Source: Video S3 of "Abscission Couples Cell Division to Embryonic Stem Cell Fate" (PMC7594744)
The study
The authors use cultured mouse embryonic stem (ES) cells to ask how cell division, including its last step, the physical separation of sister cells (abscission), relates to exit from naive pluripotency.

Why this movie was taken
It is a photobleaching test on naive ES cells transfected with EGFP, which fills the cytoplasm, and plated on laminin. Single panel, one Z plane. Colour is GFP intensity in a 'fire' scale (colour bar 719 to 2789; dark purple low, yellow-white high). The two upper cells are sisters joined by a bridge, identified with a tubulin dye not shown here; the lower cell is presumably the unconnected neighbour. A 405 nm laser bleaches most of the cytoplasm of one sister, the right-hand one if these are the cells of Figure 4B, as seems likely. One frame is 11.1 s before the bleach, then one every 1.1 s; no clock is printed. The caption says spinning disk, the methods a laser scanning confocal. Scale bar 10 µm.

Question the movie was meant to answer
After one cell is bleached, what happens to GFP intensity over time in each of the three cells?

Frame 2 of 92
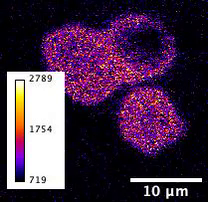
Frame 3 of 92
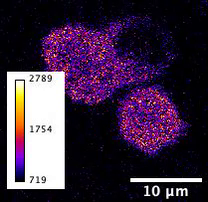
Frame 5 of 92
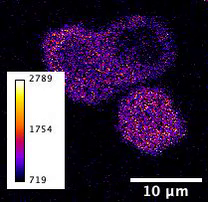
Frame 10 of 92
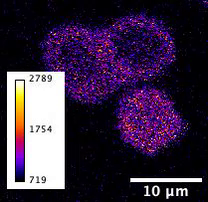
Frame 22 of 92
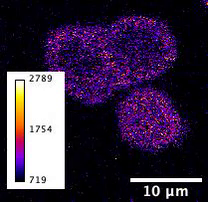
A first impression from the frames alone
The sisters equalise EGFP within about 10 s, faster than a thin midbody bridge should allow. Seen: after the bleach the right sister's rim refills over a few seconds while the left sister dims faster than the neighbour, and the two cytoplasms nearly match by about frame 10. Known: a soluble protein crosses a narrow tube at a rate set by cross-section divided by length. My rough estimate, assuming EGFP at about 20 µm²/s and cells of about 10 µm, gives a minute or more for a bridge 1 µm wide and several µm long. Inference: this pair may be joined by an opening several µm wide and very short, meaning a late furrow or a partly reopened one rather than a mature midbody. If so, the state called 'bridge-connected' could include quite different degrees of continuity. Stray bleaching of the left sister and unbleached EGFP outside the plane could exaggerate the speed.

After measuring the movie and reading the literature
Bridged sister stem cells quickly share GFP
In the one pair filmed, cytoplasmic GFP evened out between two bridged sister stem cells within about 10 seconds of bleaching one of them, but the movie cannot show whether their connection is wider than the roughly 1 µm bridges the authors measured.

What could not be tested comes first. No pair with a cut bridge was bleached, only one plane was imaged, and this pair's bridge size and membranes were not available to me. Everything below rests on 1 of 1 pair and one neighbour; neither of the two other movies opened repeats the experiment.

The observation holds. In cytoplasmic rings that leave out nuclei, the bleached sister has 20% of its sister's GFP at frame 3, 59% at frame 6, 88% at frames 9-10 and about 100% by frames 11-22. The difference decays in 2.9±0.3 s, or 1.5-4.5 s over other choices of region, with equality good only to 0.1-0.2. Display clipping does not create this speed, and the paper's Fig 4C reads about 4 s. The unbleached sister falls below the neighbour while the bleached one rises, each by about 0.3 from frame 3 to 16.

Exchange is the likeliest cause (about 75%). Most of the unbleached sister's loss came after frame 3, when the target nucleus was already brightening. Several measurements disagree with pure exchange. The left cell loses faster than the right gains, and the pair total dips and then rises. The left nucleus falls with its cytoplasm, then stays low. The zone near the contact is already lower at frame 3, after which near and far fall together, and I see no entry point in the right cell. One pair in Fig 4D/E falls to about 0.12, below what equal sharing permits. Stray bleaching and out-of-plane GFP may therefore contribute.

Whether exchange is too fast for a thin bridge cannot be told. At 20 µm²/s, bridges 1.2-1.6 µm wide and 1-3 µm long need about 10-44 s. At 50 µm²/s, near the published mean for EGFP in living nuclei, they need 4-17 s, and a wide, short one 4-6 s. Sampling assumed values gives a median of 15 s, with 2% at or below 5 s. This tension depends on guessed volumes and on contaminated kinetics. The compact tubulin rod suggests a formed bridge.

The source plots the equalisation from this movie (Fig 4B-C) and concludes that sisters share cytoplasm. I found no rate analysis. Its boxes lie on, or partly on, nuclei, so Fig 4C is not a clean cytoplasmic measure. The nearest outside result opened is shared cytoplasm in fly germline stem cells. What remains new is a rate from one pair. Interest is low to modest.

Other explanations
1. Opening several µm wide, or a late furrow (about 15%; a sub-case of exchange). For: tau is some 3-5 times shorter than the median prediction. Against: compact tubulin rod; D near 50 removes much of the need. The seamless contact is uninformative, since touching membranes are unresolvable here. Untested in this pair.
2. Stray 405 nm or other direct loss in the left sister (about 15% as main cause, about 40% as contributor). For: left loses before right gains; near-contact zone already low at f3; left nucleus falls with the cytoplasm; one of 7 pairs in Fig 4D/E, by my count of points, reaches about 0.12, below the ~0.5 expected from equal sharing after one bleach. Against: most left loss follows f3, when the right nucleus is already rising (15, 24, 39 at f3-5). Needed control, a cut-bridge pair, does not exist.
3. Unbleached EGFP above or below the plane in the right cell (about 10% as main cause, likely contributor). For: pair total rises from 0.66 to about 0.9 by f21; right rim rises evenly around its edge. Against: it cannot lower the left cell.
4. EGFP dark states or imaging bleach. For: neighbour also falls, 522 to 388 over f2-5. Against: the sisters move in opposite directions after normalisation.
5. Display or codec artefact: distorts dim nuclear ratios, not tau in this range.

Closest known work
PMC7594744 (source, opened): nearest; same cells, same equalisation plotted. Left as new: only a fitted rate (n=1) and its comparison with bridge size.
PMC4372032 (opened): nearest outside the source; photoactivated tubulin-GFP diffuses between Drosophila germline stem cell and daughter until mid-G2. Same: cytoplasm shared long after division. Differs: cell type, tracer, and no rate-versus-size analysis in the passages read.
PMC2660426 (opened): EGFP monomer diffusion in living nuclei, mean 50.6 µm²/s; weakens the 'too fast' argument.
PMC8699595 (opened): abscission review; only a Steigemann 2009 reference matched my terms.
PMC9669650 (not opened): germline incomplete cytokinesis review.
Photobleaching across HeLa bridges is a memory, not tested.

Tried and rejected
- Loss spreading outward from the contact in the left cell: near/far ratio 0.81±0.07 at f3, 0.87±0.08 at f4-5, about 1 by f9. Too weak to claim; my first draft said it spread, now withdrawn.
- Locating influx in the right cell: top, far and lower rim recover alike within noise; maps in a check are also too noisy.
- Left nucleus: ratio to cytoplasm falls from 0.80 (f3) to about 0.5 (f17-40), then 0.64. Clipping enlarges it. Unresolved, and it counts against simple exchange.
- Right nucleus refilling: 6.0±1.2 s over f3-22 but 62±13 s over the whole movie (raw), so not one exponential; normalised long fits unconstrained.
- Neighbour normalisation after about f40: unreliable, the neighbour changes shape.
- Nine paper searches returned no report comparing EGFP exchange rate with bridge dimensions in ES cells.

